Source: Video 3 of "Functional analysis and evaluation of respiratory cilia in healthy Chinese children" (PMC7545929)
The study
The authors brush the inferior nasal turbinate of healthy Chinese children and adult volunteers in Hong Kong, and use high-speed video microscopy and electron microscopy to set reference ranges for ciliary beat frequency, beat pattern and ultrastructure.

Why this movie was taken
Beat pattern is judged from the side, from above and with cilia beating towards the observer. This clip is from one subject in the 13–17 year group and appears to be the above view. Living ciliated epithelium, with no stain or fluorescent marker, lies in a slide chamber on a 37 °C stage under a ×100 interference contrast lens; grey levels are optical contrast only. Single panel. The study records at 500 frames per second, and the printed header, partly hard to read, seems to give the file name, date, time and 500 fps. Clips are played back slowed; the exact playback factor and duration in real time are not stated. No scale bar.

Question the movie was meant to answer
How do the cilia move when seen from above, and is the movement alike from cell to cell?

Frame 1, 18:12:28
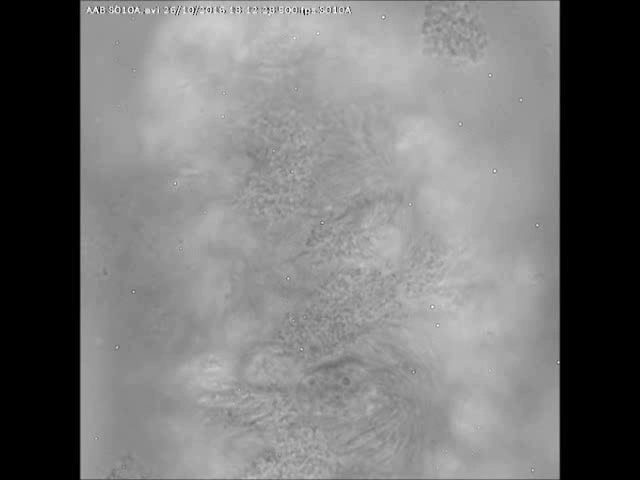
This is a living strip of nasal lining from a healthy teenager, seen from above, in which multiciliated cells carry the motile cilia that move mucus towards the throat. From other work, each such cell bears roughly 200 cilia. Inside each cilium, ATP-driven dynein arms slide the microtubule doublets of a 9+2 axoneme, bending it through a stiff effective stroke and a more curled recovery stroke. Basal bodies facing the same way give neighbouring cells a shared stroke direction, and fluid coupling helps time them into waves. At around ten beats per second, 500 frames per second would give dozens of images per cycle, enough to ask whether stroke direction and timing match from cell to cell.

The epithelium still carries dense cilia here. Stippled patches are probably ciliary tips seen nearly end-on, while fine, curved streaks beside them are probably shafts leaning over and seen lengthwise. The streaks run in different directions in different patches, which could reflect different beat phases, different cell orientations or a folded strip. The smooth areas between may be non-ciliated cells, such as goblet cells, or surface outside the thin focal plane. A single frame cannot show whether the cilia are beating or coordinated.

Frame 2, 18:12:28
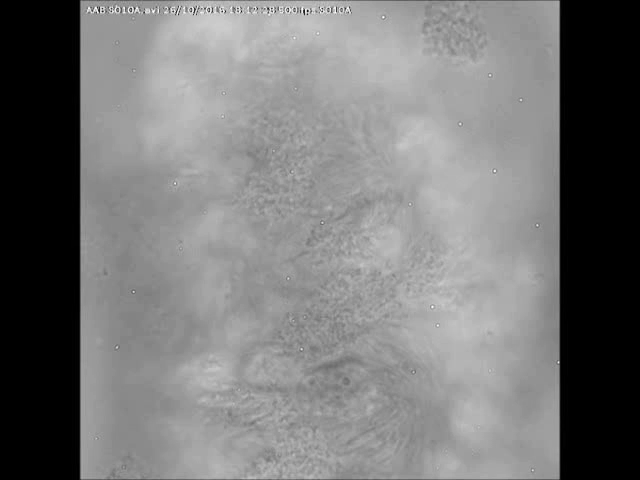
The cilia did not move over this interval because the image itself is a repeat of the previous one: tip patches, leaning shafts and the fan beside the upper tip patch all stay exactly where they were, in every group at once and in the surrounding fluid too. Independent cells beating at different phases would not all stop together for one image, so this is a property of the recording and not a pause in dynein activity.

The stillness therefore says nothing about motility, stroke direction or cell-to-cell timing. It also warns that frames here are not a steady clock of one image every 2 ms, so any beat rate read by counting frames would be uncertain. The differing shaft directions are simply unchanged, and beat phase and cell orientation remain equally possible explanations.

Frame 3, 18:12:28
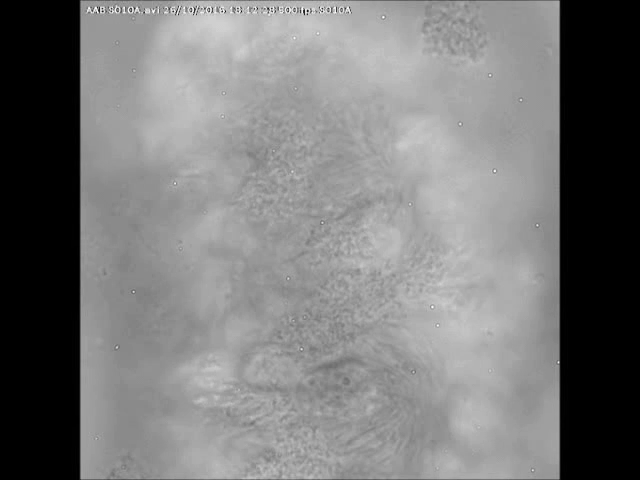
The cilia are now actively moving: at the strip's edges the shafts change their lean and visibility, and the tip texture rearranges slightly within the central patches, while the smooth rounded cell and the dark-rimmed body keep their places. Movement of the cilia relative to a still surface points to bending driven by their own dynein rather than drift of the whole strip, and makes a general pause unlikely.

The change is uneven. Shafts along the lower left margin reach slightly further outward and stand out more clearly, and those beside the right-hand patch also become more distinct, whereas the isolated tip patch at the upper right looks almost unchanged. Neighbouring groups are probably at different points in the beat, although cilia moving through the thin focal plane could look similar. The unchanged patch could be in a slow phase or barely beating. One small step does not separate effective from recovery stroke, or reveal a shared direction.

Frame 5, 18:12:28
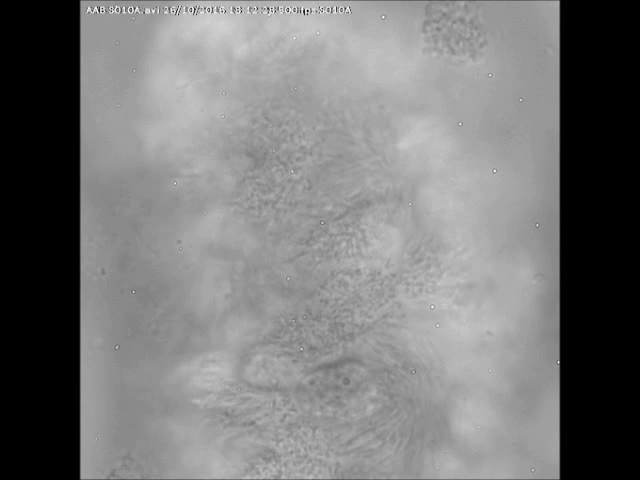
Cilia on the central cells are swinging over together: beside the smooth rounded cell, the dotted tips have drawn out into short, roughly parallel streaks, and the patch towards the strip's right edge has passed from stipple to slanted shafts. The change builds steadily in one sense, as expected if many axonemes in a cell bend at nearly the same phase, presenting more of each shaft to the view. A focus shift is unlikely, because the rounded cell and dark-rimmed body stay equally sharp.

Other groups do something different. The highlights on the lower left shafts fade, the upper fan becomes less distinct, and the band of tips between keeps more of its stipple. Neighbouring cells therefore probably hold different beat phases, as in a metachronal wave, although differing orientations could contribute. The isolated upper right patch still hardly changes, but these few images probably span only milliseconds, too brief to call it immotile or to identify effective strokes.

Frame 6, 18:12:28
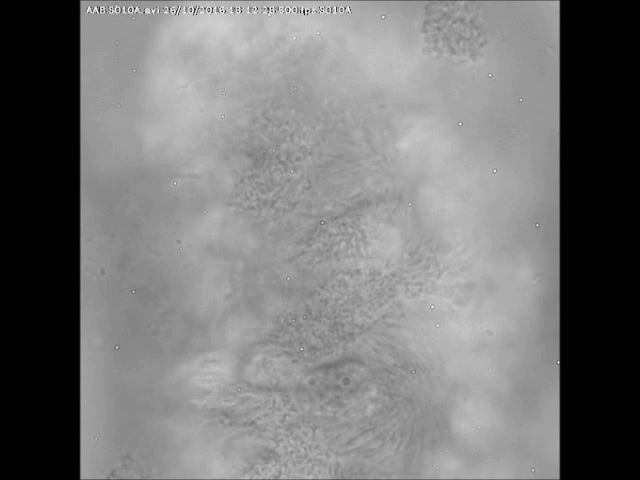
The cilia continue to bend by a small step, and on the upper cells the tips shift together in one direction by a fraction of a tip spacing, as expected if the axonemes of that patch bend nearly in phase. The fan of shafts beside it changes only in fine detail, with no common direction, and the dark fold below stays put. This supports local movement of cilia rather than drift of the strip. The upper tips also moved less in this step than when motion first appeared, so they could be slowing towards a turning point.

Just below the fold, the cilia keep their short, parallel streaks. They have not swung back, so that cell is probably still within the same part of its stroke. The lower left shafts keep edging outward with faded highlights, continuing their earlier change. Unequal progress between groups still fits different beat phases, but no wave can be followed from cell to cell, and no group has completed a cycle. The isolated upper right patch again barely changes; whether it is slow or stalled remains open.

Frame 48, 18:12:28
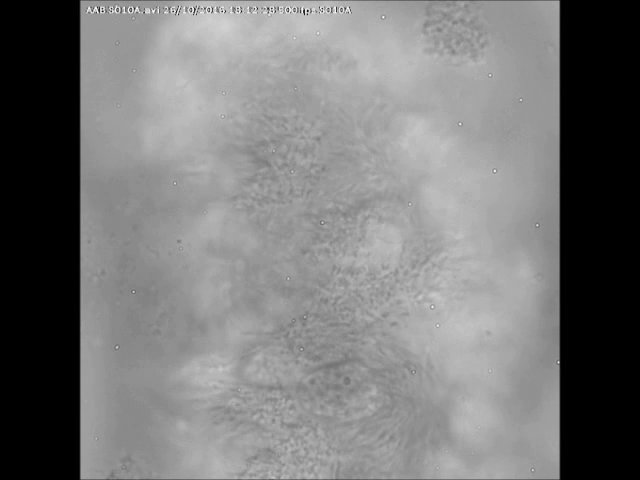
The cilia have now beaten through roughly one and a half cycles: the upper patch made two quick, shared sweeps towards the strip's far end about 28 frames apart, and the lower left shafts made a new outward swing. This is repeated dynein-driven bending, with no lasting change in the tissue; the dark-rimmed body only rocks slightly in place, probably pushed by the beating around it.

Beside the smooth cell, cilia that earlier leaned as short, parallel streaks have swung across and back, and now show mainly as softer tips at its margin. The right-hand group shows slanted shafts, and the upper patch mixes streaks with stipple. Neighbouring groups still differ in pose, through beat phase, cell orientation or both.

The isolated upper right patch was not still. It swayed to and fro by about 4% of its width, yet its tips kept the same arrangement throughout. Tips on the beating cells rearrange far more, so this patch is either rocked as one piece or moves in very close unison.

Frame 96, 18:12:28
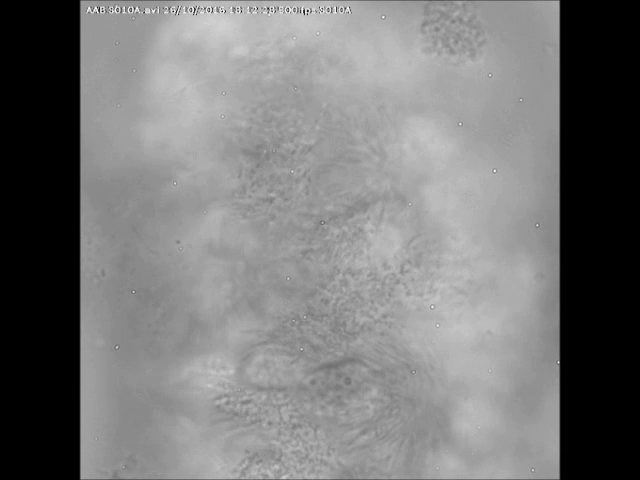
The epithelium keeps beating, with no lasting change: the smooth cell stays in place and the dark-rimmed body only rocks to and fro by a few percent of its width. The cilia beside the smooth cell again lean as short streaks reaching over its margin, a pose this group held earlier, as expected if it returns through the same path beat after beat. The right-hand group has gone from long slanted shafts to mostly stippled tips, and the fan above shows its curved shafts more clearly. Neighbouring groups therefore still differ in pose, which fits either phase differences or differing cell orientation.

The dark band above the smooth cell, paler before, is strong again. It never disappears and keeps its line while its depth varies with the beat of the cilia beside it, so it is probably a standing fold or furrow that shafts cover and uncover.

The isolated upper right patch has swayed through another slow loop and sits closer to the strip, with its tips still in the same arrangement. Rocking as one piece explains this better than weak independent beating of its cilia.

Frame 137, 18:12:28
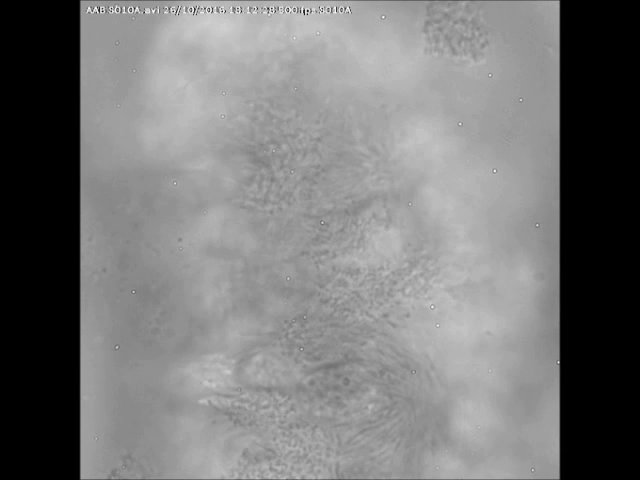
The epithelium keeps beating without lasting change: the smooth cell is still seated among its ciliated neighbours, and each group shows another pose within its usual range. The right-hand group has returned from stippled tips to slanted shafts, as it held before, which fits axonemes repeating the same path. Cilia on the lower cell lie lengthwise, arching over the dark-rimmed body and fanning around its outer side. The lower left shafts are caught in a brisk outward swing, their tips travelling together away from the strip. The dark band above the smooth cell is paler but still there on the same line, as expected of a standing fold partly covered by passing cilia.

The isolated upper right patch sits slightly farther from the strip, while the dark-rimmed body has not moved that way, so this is not drift of the whole sample. All its tips have moved together without rearranging. Passive sway in the neighbours' flow is therefore more likely than a beat of its own, though a very small unison beat is not excluded. Shared stroke direction and wave timing remain unresolved.

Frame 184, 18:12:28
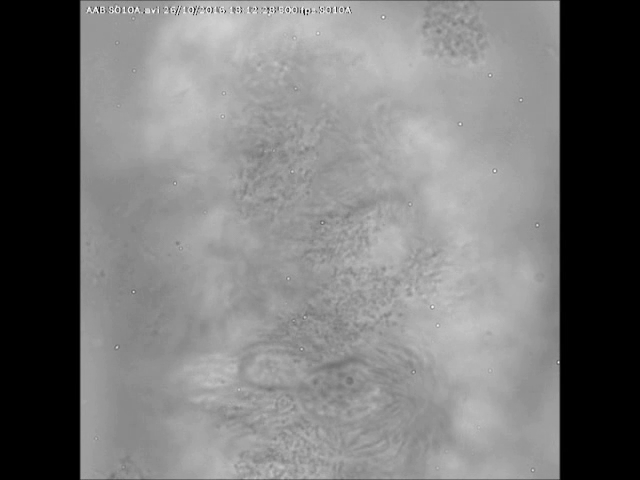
The beating cilia are rocking the tissue beneath them: the dark-rimmed body, seated in the strip, is displaced sideways by roughly 5% of its width compared with a dozen frames earlier, and it swings at about the same pace as the cilia around it. It is probably pushed by their combined strokes, since other parts of the field do not shift with it.

Beside the smooth cell, the cilia swung through a phase of parallel, wavy streaks and then shortened towards stippled tips, and they are now almost still, while the upper patch is in the middle of its quick sweep towards the strip's far end. The group below the smooth cell sharpened into discrete tips, and the right-hand group kept slanted shafts. Neighbours thus differ in timing within the same few images. On the lower left, cilia that ended in distinct tips now lie lengthwise, reaching outward.

The dark band above the smooth cell has deepened again. The isolated upper right patch has moved back towards the strip with its tips still in the same arrangement, so its displacement is reversible, as expected of passive sway.

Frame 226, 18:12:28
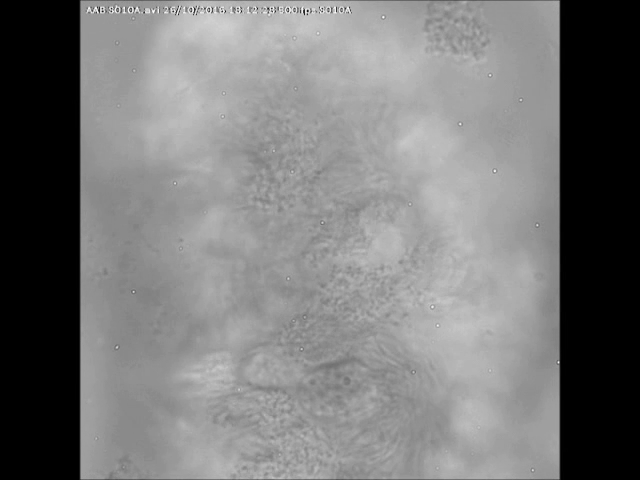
The epithelium keeps beating with no lasting change, but it is not rigid: the oval, dark-rimmed body has swung back from its sideways displacement, across and out again, while the smooth cell keeps its place among cilia in another mix of poses. Above the smooth cell, the dark band grows paler as nearby cilia shift across it, without vanishing. This fits a standing fold whose depth is masked and revealed once per beat.

The right-hand group has gone from distinct slanted shafts to faint, outward-curving ones, probably because many have swung out of the thin focal plane. The group just below the smooth cell meanwhile keeps discrete tips, and cilia above the dark-rimmed body lie lengthwise. Such unequal progress still favours differing beat phases.

The isolated upper right patch again sits slightly farther from the strip, so its displacement recurs, and its tips still hold one pattern. It goes on swaying as a single piece, more like something pushed by its neighbours than a cell whose cilia beat as the strip's do.

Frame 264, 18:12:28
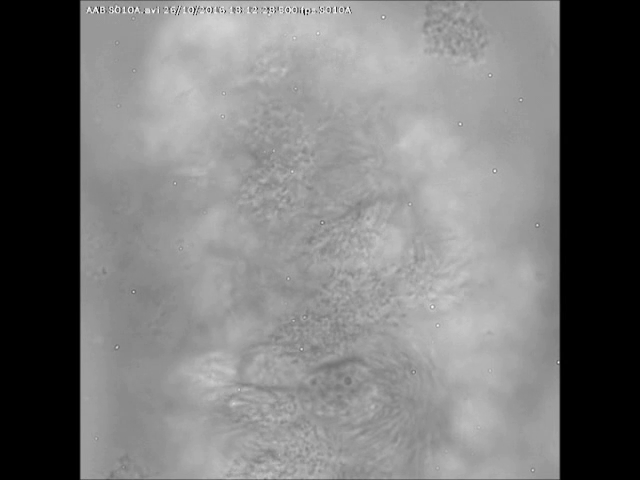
The epithelium keeps beating in place, and the cilia beside the smooth cell are bending together again. They first swung towards the smooth cell, then reversed, and their tips now draw back from it as a group, with parallel streaks covering its near margin while its centre stays clear. Such a shared reversal is expected if axonemes on one cell bend nearly in phase. The dark band above them has deepened again. It does so once in each beat of this group, as expected of a standing fold or furrow whose edge is bared when the shafts lean that way.

The right-hand group has swept outward and shows distinct outward-slanting shafts again. Cilia at the strip's far upper end come into view as short streaks, while the tips of the patch below them glide together in the slower half of their beat. Unequal progress still favours phase differences. The isolated upper right patch has moved back slightly towards the strip, its tips still in one fixed pattern, so its small sway is reversible and probably passive.

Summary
Multiciliated cells of this living nasal lining beat in place throughout the movie, all within clock second 18:12:28. From other work, dynein sliding of axonemal doublets bends each cilium, and aligned basal bodies and fluid coupling coordinate the strokes that clear mucus. Here, cilia on one cell bent largely together: beside the smooth cell, tips repeatedly drew out into parallel streaks, swung across and came back. The beating also rocked the tissue: the dark-rimmed body swung sideways by up to about 6% of its width at the same pace, then returned.

The rhythm differs between groups. The upper patch made nine quick sweeps, one every 29 frames (28–30), and the group beside the smooth cell kept the same period. The lower left shafts swung outward every 35 frames on average (31–43), and the bright shafts just above them about every 23, apart from one probable missed or unseen beat. These ratios are sound, but beats per second are not recoverable: about one frame in ten repeats its predecessor, and images may also have been skipped. Counting each distinct image as 2 ms would give roughly 16–24 Hz, high beside about 12 Hz reported in human trachea (PMC7468155). No lasting tissue change appeared.

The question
The movie answers this partly. Seen from above, cilia swing repeatedly between end-on tips and leaning shafts, and cilia on one cell move much alike.

Movement is not the same from cell to cell. Two groups, the upper patch and the one beside the smooth cell, share a period and stay in step: the upper patch's quick sweep follows the other's sweep away from the smooth cell by about 9 frames, a third of a cycle, in eight successive beats. Such a stable delay is what a metachronal wave or a common mechanical drive would give, but two groups do not show a travelling wave. The lower left groups keep slower and faster rhythms of their own. The visible quick sweeps also point different ways: towards the strip's far end in the upper patch, and outward from the strip at the lower left. A shared effective-stroke direction was therefore not found, although folding of the strip and the thin focal plane could contribute.

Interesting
1. The isolated upper right patch sways to and fro by about 7% of its width, roughly every 27 frames, but its tips keep one fixed pattern, whereas tips on beating cells rearrange strongly. It could be a detached cell with stalled cilia, a granular cell without beating cilia, or cilia moving in tight unison. I favour passive rocking by the neighbours, with moderate confidence. Refocusing, or briefly stopping the strip's cilia, would test this.

2. Shafts curve around the dark-rimmed body rather than lying parallel. This could reflect a rounded strip edge, bending around an obstacle, or locally divergent basal body polarity. I favour geometry, with low confidence. Basal foot orientation by electron microscopy, or labelled basal bodies and rootlets, would separate these.

3. Lower left tips travel outward together as sharp streaks, up to about three times faster than any inward motion that can be followed. This could be the effective stroke, or the inward half could lie outside the focal plane. I favour an outward effective stroke, with low to moderate confidence. A side view of the same edge, with beads to show flow direction, would settle it.

